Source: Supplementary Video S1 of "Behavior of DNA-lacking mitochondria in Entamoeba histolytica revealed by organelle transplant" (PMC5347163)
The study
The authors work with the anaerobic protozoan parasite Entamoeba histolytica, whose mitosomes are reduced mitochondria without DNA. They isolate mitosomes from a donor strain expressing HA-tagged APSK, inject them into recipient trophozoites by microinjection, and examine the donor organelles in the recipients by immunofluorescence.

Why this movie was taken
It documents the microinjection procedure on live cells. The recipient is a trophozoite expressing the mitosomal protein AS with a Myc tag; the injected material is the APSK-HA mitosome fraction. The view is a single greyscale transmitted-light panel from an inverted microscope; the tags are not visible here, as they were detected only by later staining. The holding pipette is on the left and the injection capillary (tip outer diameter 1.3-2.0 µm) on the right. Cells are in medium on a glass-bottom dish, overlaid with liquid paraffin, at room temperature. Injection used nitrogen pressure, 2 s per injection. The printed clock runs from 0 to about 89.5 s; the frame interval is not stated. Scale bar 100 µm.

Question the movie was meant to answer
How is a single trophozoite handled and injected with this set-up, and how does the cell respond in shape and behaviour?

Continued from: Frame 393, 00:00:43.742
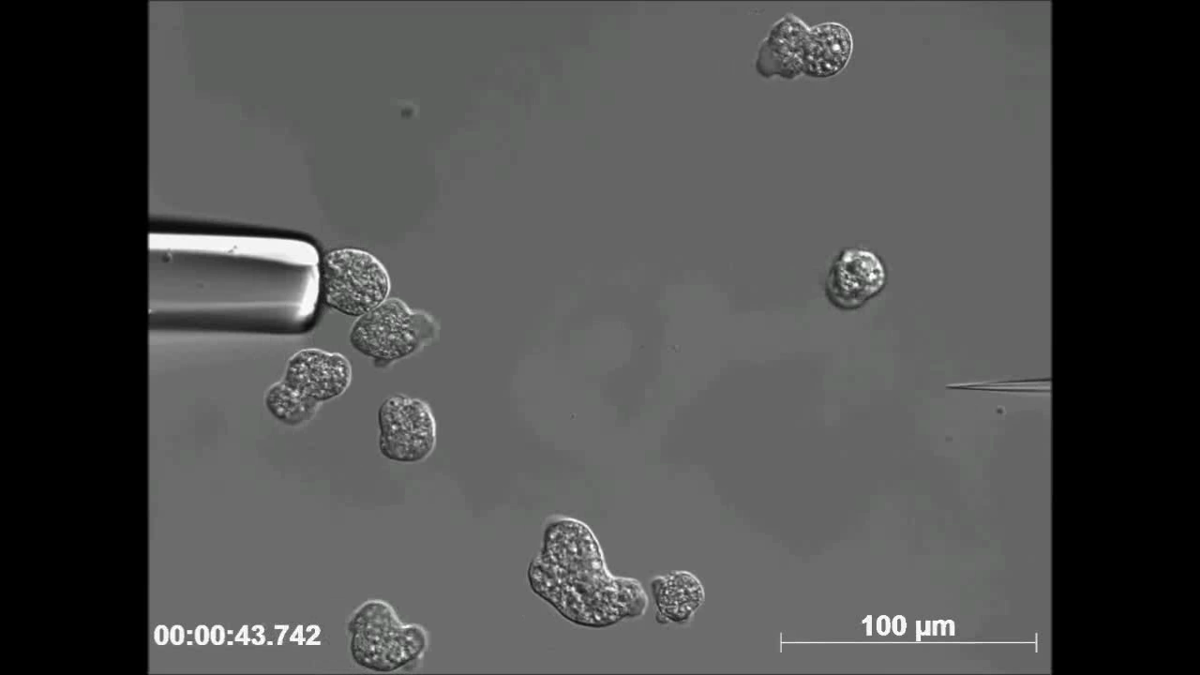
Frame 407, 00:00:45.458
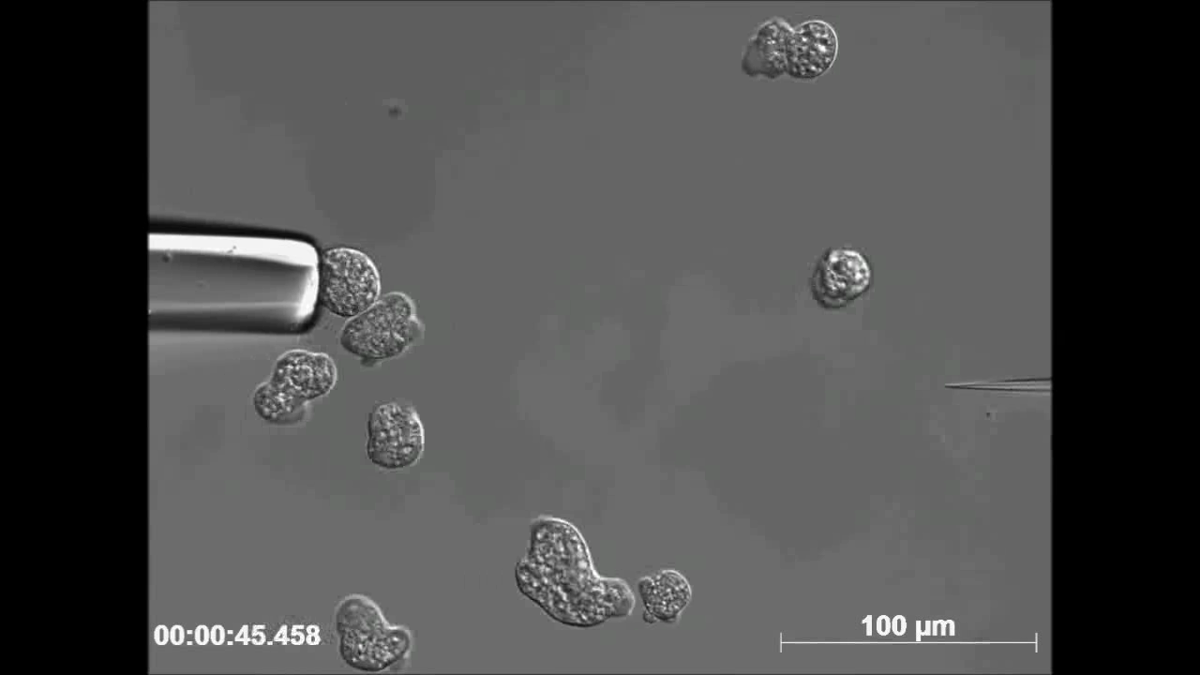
The held trophozoite has largely lost its grip on the dish and stays at the holding pipette. By 44.8 s the dish has carried the unheld cells about 29 to 32 µm toward the stationary pipette, then about 23 µm back by 45.5 s, yet this cell stays at the mouth both ways. Pushing by the glass explains the first half, but staying put on the return needs suction or adhesion. The cell ends shorter along the pipette axis, about 23 rather than 26 µm, without being drawn out into the oval seen after earlier returns, so the dish probably pulls on it less than before. It shows no obvious blebbing or rupture.

Its neighbour, still dish-borne, is pressed against the pipette's lower rim and rebounds as an intact oblong. Its clear bleb shortens, through compression, retraction or endoplasm inflow, as a second clear-edged lobe rises beside it. The heart-shaped cell's neck widens, probably as endoplasm and cortex merge its two lobes, and the clear bleb beside the neck grows. The lowest cell extends a granule-poor lobe, so untouched cells keep moving by blebs. Nothing has been injected.

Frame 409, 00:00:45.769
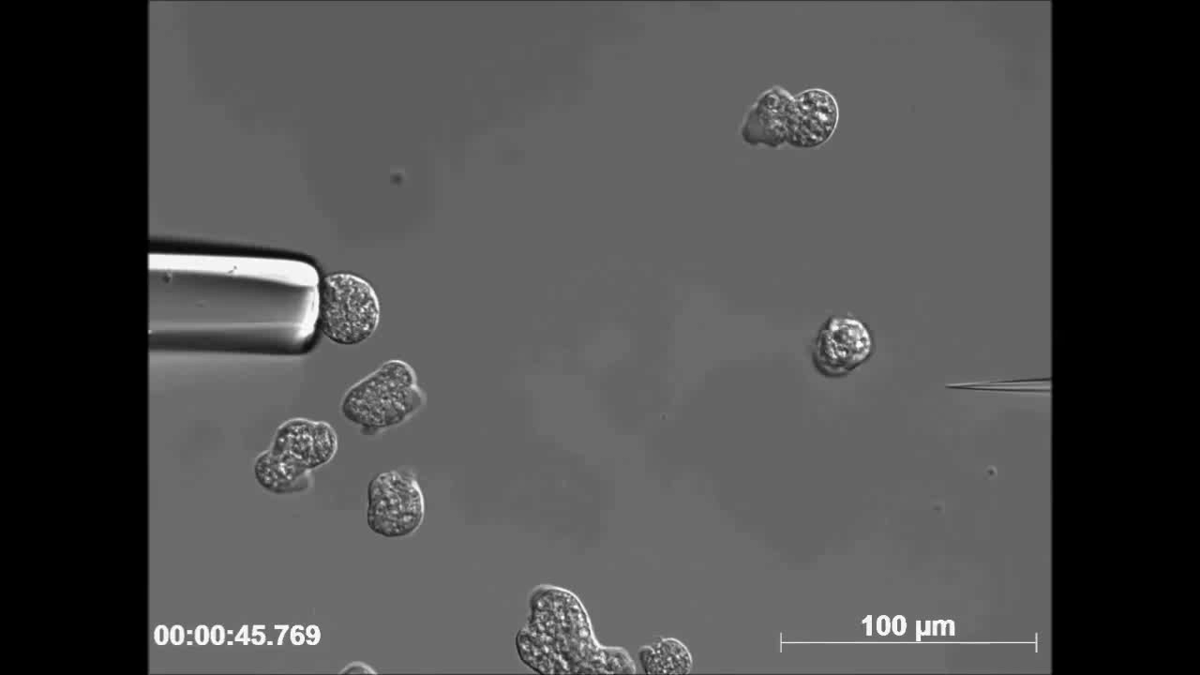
The held trophozoite now travels with the holding pipette rather than the dish, and its contact with its neighbour has given way. In 0.31 s the dish carries the unheld cells about 27 µm (nearly 90 µm/s), while the pipette moves only about 8 µm the same way. The held cell moves 10 to 11 µm, so it follows the glass mouth and slips only about 3 µm along it. This supports the firmer hold inferred earlier; the small slip could reflect fluid drag, residual grip on the dish or a brief pull from the neighbour.

The two cells part cleanly, with no visible strand and no obvious deformation of either, so their contact was probably weak apposition rather than strong adhesion. The held cell keeps its flattened, granule-filled form without an obvious bleb. The other cells' lobes and clear blebs change little, as expected over so short a time. The held cell is now isolated, but nothing has been injected.

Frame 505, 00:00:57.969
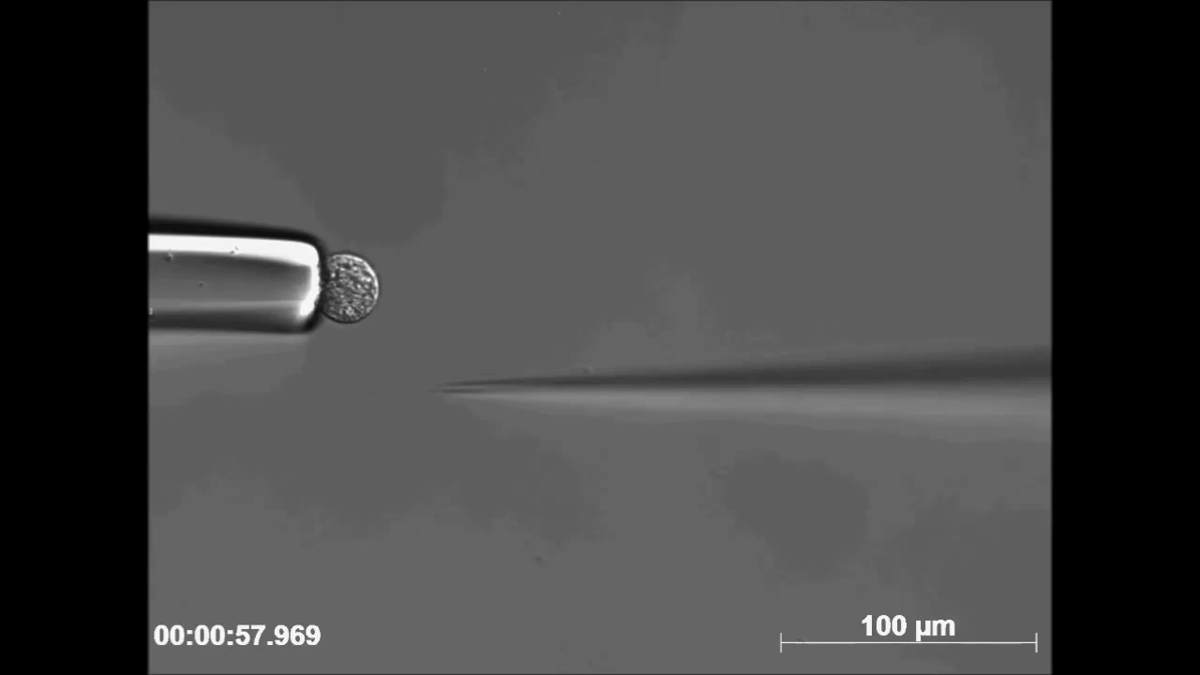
The held trophozoite is now alone on the holding pipette and stays compact, with its cortex containing the pressure of the endoplasm. The unheld cells are gone by 47.8 s. This cell follows the pipette's 8 µm shift and then stays at the mouth for about 10 s, so it is no longer carried by the dish. Suction, perhaps with adhesion, is enough to keep it there. It remains about 22 µm along the pipette axis and 28 µm across, with no visible tongue entering the glass.

Its smooth, granule-filled outline shows no bleb, whereas free cells formed blebs within seconds. Contact with the pipette alone does not explain this, because the same cell blebbed at about 25 s while pressed against the mouth and still gripping the dish. Losing the dish as a substrate may favour uniform cortical tension over pseudopod growth. A pause in its own bleb cycle is as likely, however, and blebs along the viewing axis could be missed.

The injection capillary arrives by 54.0 s, passes about 28 µm beside the cell by 56.0 s, then draws partly back. The cell neither flinches nor deforms, and it has not been pierced or injected.

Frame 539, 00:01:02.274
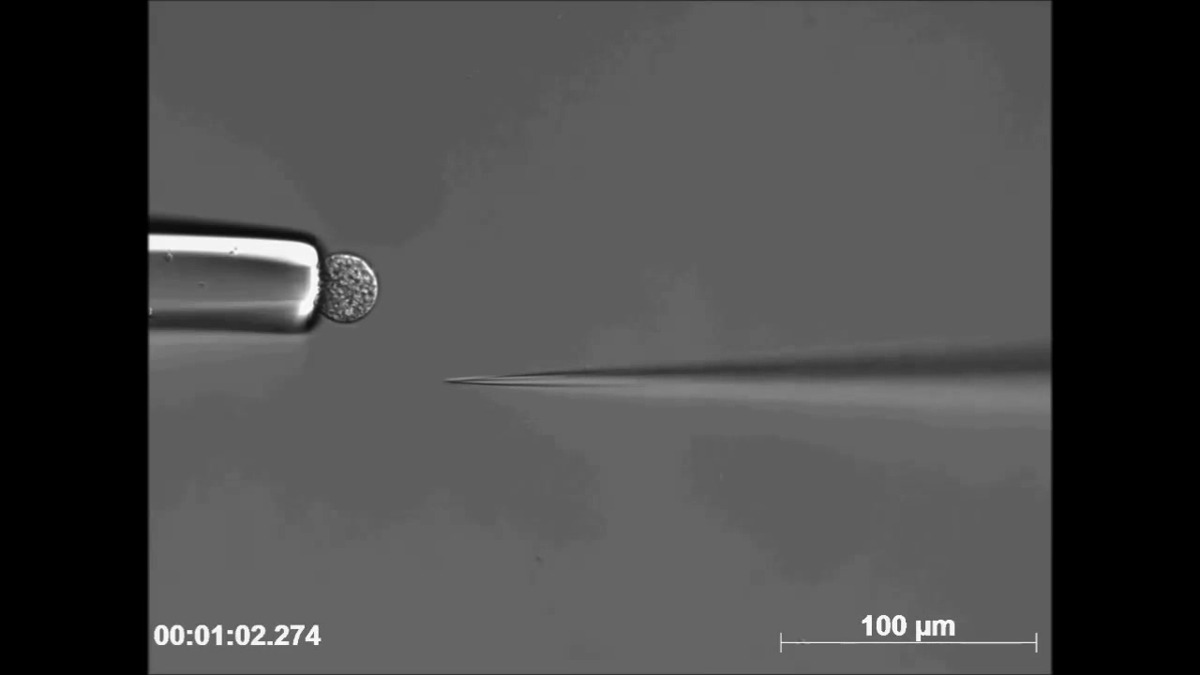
The held trophozoite keeps its shape for another 4.3 s: it stays at the holding pipette, about 22 µm along the pipette axis and 27 to 28 µm across, with a smooth edge, no visible bleb and no tongue of cortex in the mouth. Cortical tension and the pipette's weak load therefore appear to be in balance, since a continuing creep into the glass would shorten the cell.

This steady outline does not mean the interior is still. The granule pattern differs between the start and end while the pipette's edges stay equally sharp, so the endoplasm is probably moving, or the cell is turning slightly against the mouth, although a small change in cell height could alter the pattern too.

The injection capillary's tip sharpens as it shifts only a few micrometres, still roughly 40 µm from the cell. The operator is probably matching its height to the cell's, so that it will meet the cortex rather than pass above or below. Nothing has been pierced or injected.

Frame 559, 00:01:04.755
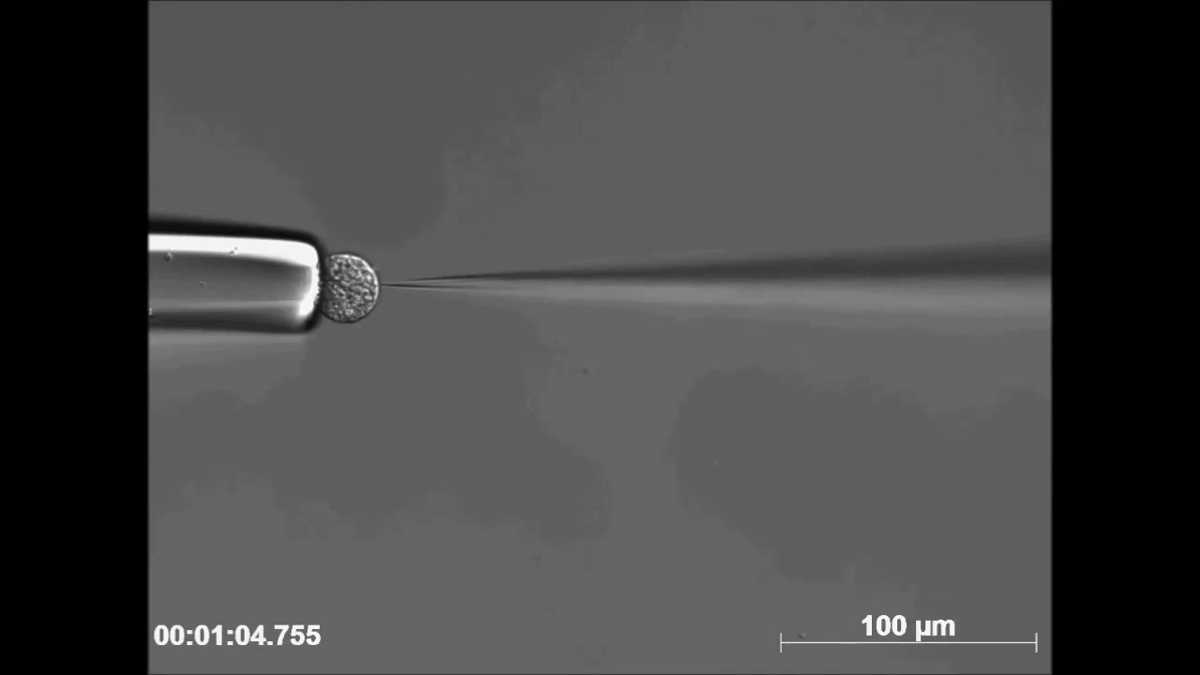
The held trophozoite still rests undeformed as the injection capillary reaches its free side, so its cortex has not yet taken a visible load. The tip first swings into line with the cell's middle, mostly within 0.7 s, then advances about 30 µm in under 2 s. It now lies at or within about 1 µm of the surface, opposite the holding pipette, which can brace the cell against a push. Any contact must be very light: the free edge stays convex, with no dimple, and the cell remains about 23 µm along the pipette axis and 27 µm across.

The approach provokes no visible bleb or recoil, though two seconds is short for a response. The granule pattern changes again while the outline holds, consistent with endoplasmic movement or slight turning within a stable cortex. A soft cortex would probably indent before its membrane gives way, so the smooth edge argues against piercing. There is no sign of injection.

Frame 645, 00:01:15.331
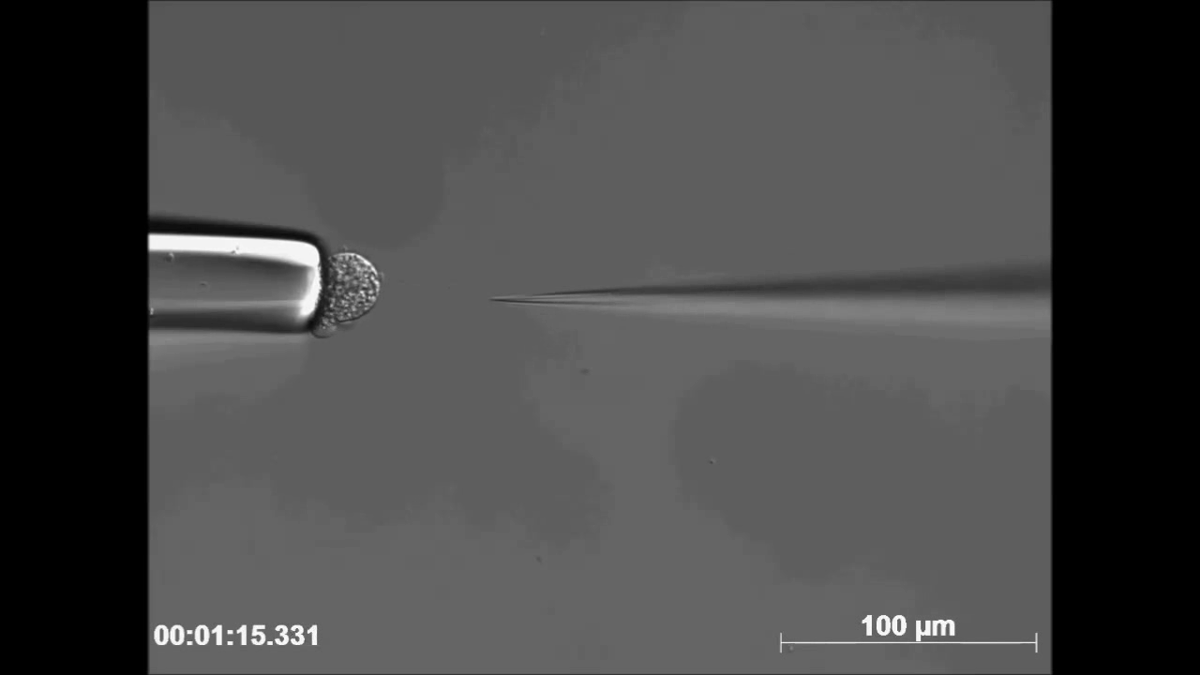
The held trophozoite has been pierced, and its cortex answers with blebs yet holds the cell together. The capillary crosses the free edge between about 65.0 and 65.5 s and by 66 to 67 s has advanced some 13 to 15 µm, so its dark tip lies about 11 µm deep among the granules, near the cell's middle. The rim moves inward by only about 1 µm, so membrane and cortex give way under little indentation. The tip stays inside for about 5 s, then backs out from 72 s; as it leaves at 73.6 to 74.1 s the surface clings to it, is drawn into a small point and springs back, leaving a 2 µm tuft at the entry site. Nothing visible marks the pressure pulse: there is no clear swelling or burst of granule movement, so delivery of mitosomes cannot be seen.

The first bleb, clear and about 6 µm wide, appears at about 69.2 s on the flank beside the pipette while the tip is still inside. A small nub follows on the opposite flank. A second, separate bleb emerges at the pipette's rim, most clearly after the tip has left; by 75.3 s it is about 10 µm wide, with granules entering its base. Pressure or calcium entry through the wound may have detached membrane from cortex, but this cell also blebbed before injection. Its visible area is unchanged and no cytoplasm leaks, so the wound has probably resealed, as amoebae can do: in Dictyostelium, calcium entering through the pore is needed for repair (PMC7226253).

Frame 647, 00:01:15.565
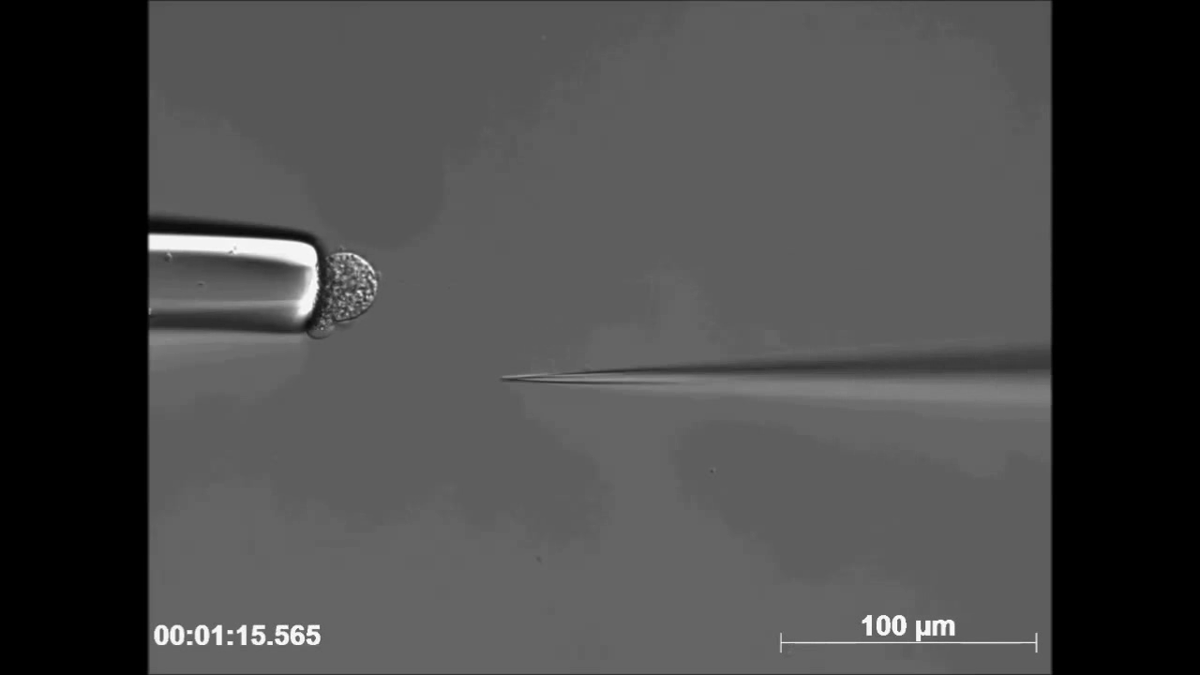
The held trophozoite stays essentially unchanged as the injection capillary swings clear, so no visible mechanical link remains between the cell and the needle. The tip moves about 31 µm sideways in 0.23 s (roughly 130 µm/s), yet the cell's free side is neither drawn toward it nor stretched into a strand, unlike the heart-shaped cell when it stuck to the holding pipette. The membrane that clung to the tip during withdrawal has therefore let go completely, and the small tuft at the entry site is not pulled after it. This fits the resealing I suggested without proving it.

The cell follows the holding pipette's shift of about 1 µm, so the hold persists. The rounded lobe along the rim and the small nubs keep their size and place, and no granules spill out. Blebs grow or retract over seconds, so this brief stability does not show that the cortical response has ended, and it gives no new evidence that mitosomes were delivered.

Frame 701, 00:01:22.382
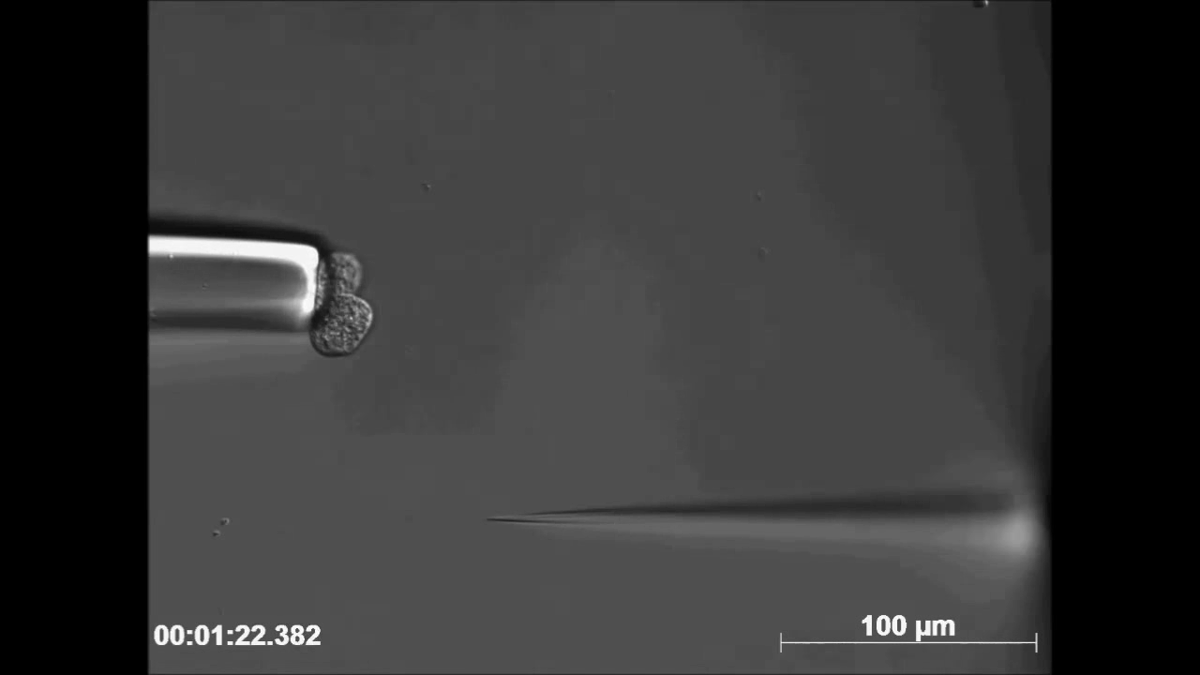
The held trophozoite is moving most of its contents into the rim-side lobe, so it is alive and motile after being pierced. The lobe, already taking granules in at its base, grows slowly from about 10 to 12 µm across by 76.6 s, then swells to about 24 µm over roughly 5 s and fills, while the original body shrinks to about 16 µm. This reciprocal change across a narrow waist points to endoplasm streaming through, probably driven by actomyosin pressure into a weakened cortical region; it is far too fast for division. With no spilled granules and a total visible area that stays nearly constant, the wound has probably closed. The body also drifts out of focus near the end, which may exaggerate its emptying slightly.

The capillary is already distant and the lobe grows outside the mouth, so neither needle nor suction is pulling it out. Uninjected cells did the same, and this cell blebbed before it was pierced, so injection need not be the cause. Losing the dish as a substrate clearly does not prevent pseudopod growth, as I had suggested it might. The hold persists while the dish carries a free, budded trophozoite past.

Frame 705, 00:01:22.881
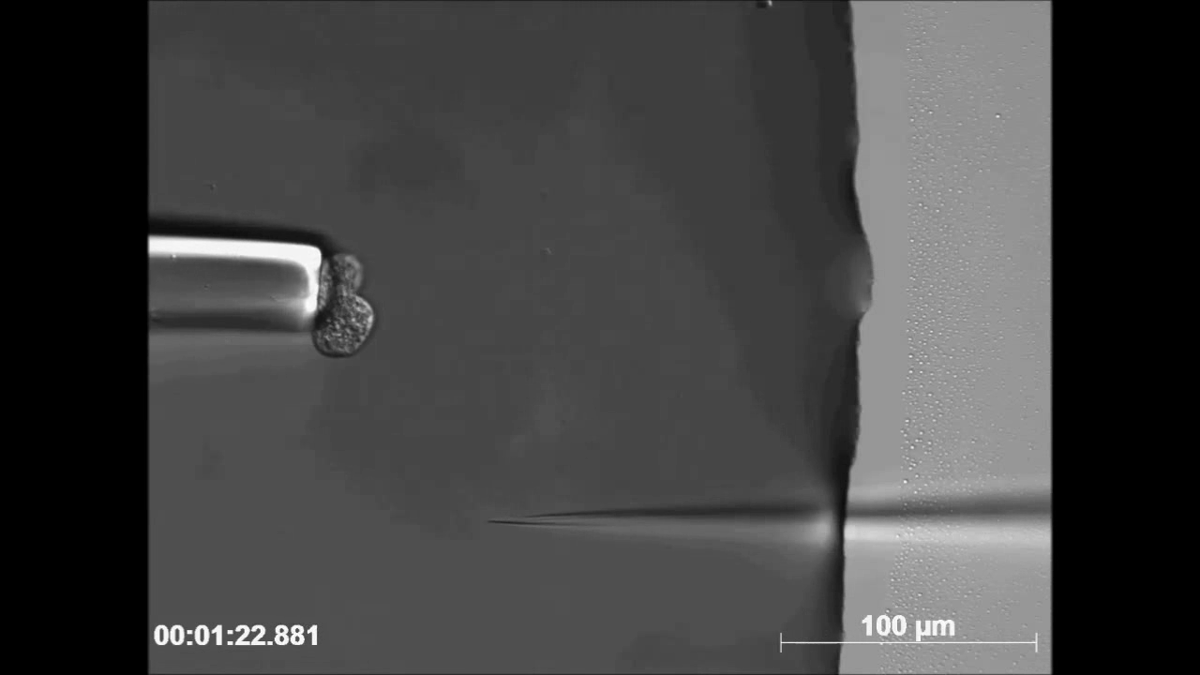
The held trophozoite keeps its contents inside and stays at the holding pipette while its surroundings rush past. In 0.5 s the dish moves about 84 µm (roughly 170 µm/s), but the cell shifts only about 1 µm, along with the pipette. Fluid drag at this speed should be only tens of piconewtons for a cell of this size, so even weak suction or adhesion could hold it.

The rim-side lobe remains granule-filled and about 24 µm across, and its narrow waist to the smaller body looks slightly sharper. A little more endoplasm may have passed through, or the cell may have turned slightly; half a second is too short to tell. No granules spill out, so it still looks intact.

The boundary entering with the dish is probably the medium's edge against the overlaid paraffin. The authors describe placing injected cells in a limited area at the periphery of the medium, so the operator is probably bringing the drop's margin to this cell to set it apart from uninjected ones. The cell is still about 190 µm inside it, away from interfacial forces that could damage its membrane.

